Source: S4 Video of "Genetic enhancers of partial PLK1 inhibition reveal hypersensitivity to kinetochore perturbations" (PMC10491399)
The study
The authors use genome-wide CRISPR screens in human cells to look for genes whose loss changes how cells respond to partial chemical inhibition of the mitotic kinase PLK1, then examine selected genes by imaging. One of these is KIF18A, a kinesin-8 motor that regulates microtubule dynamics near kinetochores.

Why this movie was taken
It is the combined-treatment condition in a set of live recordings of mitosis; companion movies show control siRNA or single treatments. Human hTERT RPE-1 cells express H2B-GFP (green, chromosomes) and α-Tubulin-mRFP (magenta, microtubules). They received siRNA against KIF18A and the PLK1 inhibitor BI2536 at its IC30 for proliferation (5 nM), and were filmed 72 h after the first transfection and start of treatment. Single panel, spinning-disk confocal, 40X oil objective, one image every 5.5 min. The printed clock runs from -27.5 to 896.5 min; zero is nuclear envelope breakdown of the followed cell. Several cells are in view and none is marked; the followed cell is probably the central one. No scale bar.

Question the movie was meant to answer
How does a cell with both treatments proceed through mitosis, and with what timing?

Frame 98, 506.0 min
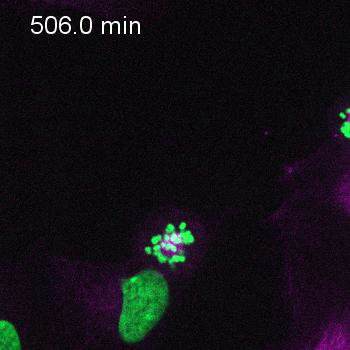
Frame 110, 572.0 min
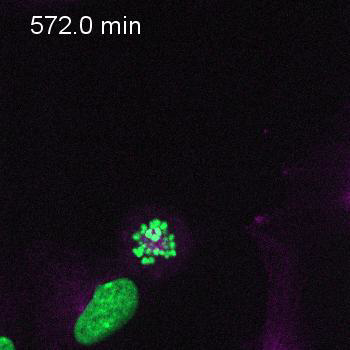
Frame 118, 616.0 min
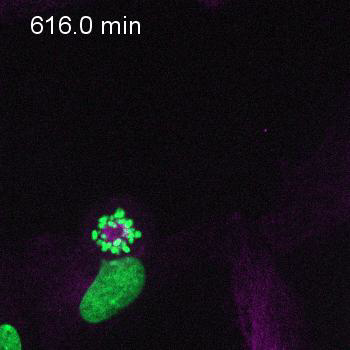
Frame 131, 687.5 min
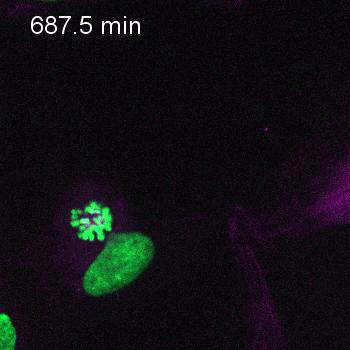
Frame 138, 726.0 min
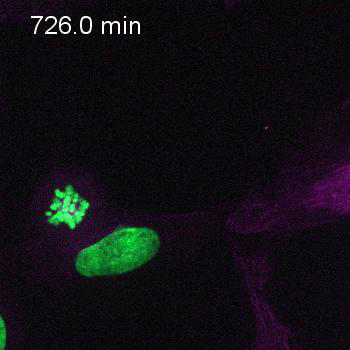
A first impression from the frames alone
Spindle tubulin dwindles late while chromosomes stay bright. Seen: tubulin is strong among the chromosomes near 500 min and weak and patchy by 825-896.5 min. The notes estimate a fall to about a third, with cytoplasmic tubulin little changed and H2B-GFP still bright, which argues against simple bleaching. Opposed poles are not clear after 445.5 min. Inference: the long arrest may exhaust the spindle, for instance through loss of pericentriolar material or nucleation when PLK1 activity is low, giving a second defect that locks the cell in mitosis. Dense spindle parts lying out of plane remain possible.

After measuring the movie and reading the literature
One arrested cell's spindle signal fades late
In one human cell stuck in mitosis for 15 hours, the fluorescent tubulin of its spindle roughly halves late on while its chromosomes stay bright, but the only other equally long-arrested cell does not show that late fall, and loss of microtubules cannot be told from a spindle turning out of view.

What cannot be settled comes first: these movies have no stated depth, no centrosome marker and no equally long arrest with PLK1 intact, and the one available comparison cell does not show the effect. The finding stands on 1 of 1 followed cell in S4 and 0 of 1 in S6.

A cell depleted of KIF18A with PLK1 partly inhibited stays in mitosis for 15 h. Its spindle tubulin does dim. Signal above cytoplasm is 73 (60-420 min), 58 (550-650) and 33 (780-900), falling 12.6 % per hour after 500 min while H2B-GFP is flat. But the reader's start is special: between 429 and 451 min the spindle turns and red and green jump together, and the compact core that follows fits a pole-on view. Against ordinary frames the fall is to a half, not a third.

Bright H2B-GFP does not exclude mRFP bleaching. In S6, SKA1 siRNA at the same drug dose, cytoplasm falls about 4 % per hour but the spindle is steady after 500 min. The spindle-to-cytoplasm ratio, which bleaching should hardly touch, ends at 0.56 of its early value here and 1.18 in S6. The outline does not shrink and the neighbour's nucleus stays sharp and bright.

Several measurements speak against polymer loss. Cytoplasm does not rise. This cell's cytoplasm fell 10.5 % per hour early, so its bleaching rate is uncertain. The decline runs with image sharpness (raw r 0.61), and only this cell blurs. S6 brightness fell and partly recovered, and most late S6 frames are also below that cell's earlier minimum. I give 45 % to some real polymer loss, 35 % to orientation or depth, 15 % to bleaching alone.

The proposed mechanism, exhaustion of nucleation that locks the cell, is untested. The same drug dose in S6 lacks the fall, and the arrest, shown to be at least partly checkpoint-dependent, begins hours earlier.

Fig 4A prints the endpoints, with weak magenta at 896.5 min and no comment; Fig 5 gives spindle length and centromere dispersion only. Late spindle rotation and pole defects in long arrest are known (PMC3149067), as is time-dependent deterioration under BI2536 in RPE1 (PMC6599003). What is left as new is a possible loss of tubulin amount in one cell; I found no such time course, in limited searches.

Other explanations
(a) Orientation/depth only, about 35 %. For: the 440 min turn changed the signal by about half within four frames; this cell alone blurs late (sharpness 2.3->1.8; neighbour constant); r 0.61 with sharpness; S6 p99 recovers. Against: sustained over more than 200 min, green flat, outline not shrinking; detrended excess-sharpness correlation only -0.08.
(b) Bleaching/no replenishment only, about 15 %. For: S6 cytoplasm 50->23; -10.5 %/h early cytoplasm in this cell; H2B-GFP is a different fluorophore and does not exclude mRFP bleaching. Against: cytoplasm of the same cell barely falls while the spindle halves.
(c) Pre-death decline, slippage or start of exit, about 5 %. Against: chromosomes stay condensed and separate and the cell stays round. The movie ends, so a slow pre-death decline is not excluded.
(d) Encoding/crosstalk: interphase nuclei dark in red; chroma compression mottles red near chromosomes but green is constant. Rejected as the cause of the trend.

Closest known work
Nearest opened: PMC3149067. HeLa cells in extended metaphase arrest scatter chromosomes, rotate their spindles and gain extra poles with disengaged centrioles 60-344 min after scattering. Same: late secondary spindle defects and rotation in long arrest, without needing PLK1 inhibition. Differs: no loss of tubulin mass in the passages read. Left as new: only a possible decline of spindle tubulin amount, in one cell.
PMC6599003 (opened): BI2536-treated RPE1 align, then metaphase collapses with centromere rupture. Same cell type and drug, deterioration with time; differs: chromosomes and centromeres, no KIF18A depletion, no tubulin decline in passages read.
PMC13104951 (opened, a check, preprint): KIF18A knockdown lowers kinetochore-microtubule stability, RPE-1 included; fixed, no arrest-time axis.
Abstract only: PMC2695007 (PLK1 recruits gamma-tubulin complexes), PMC8394630 (ATAT1 loss, spindle collapse, less centrosomal PLK1), PMC10907621 (KIF18A inhibition and checkpoint delay).

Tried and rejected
Saturation and repeated frames: not the cause. Large GFP bleed into red: nuclei dark in red. Field-wide focus or lamp loss: neighbour nucleus constant. Sliding toward the cell cap: outline not shrinking. Green-normalised signal: same -12.6 %/h. Short-term red-green coupling: detrended r 0.02 after 500 min. "Below every earlier value" as a specific test: dropped, because S6 mostly meets it too. "Three times the bleaching rate": dropped as a firm claim, because this cell's own early cytoplasm fell at -10.5 %/h. Whole-frame red as bleaching reference in S2/S3/S5/S8: +6.5 to -8.6 %/h, dominated by cells moving in and out, unusable. The second arrested cell in S4 leaves the frame by about 506 min, so no long control inside the movie. S1 and S7 not opened.

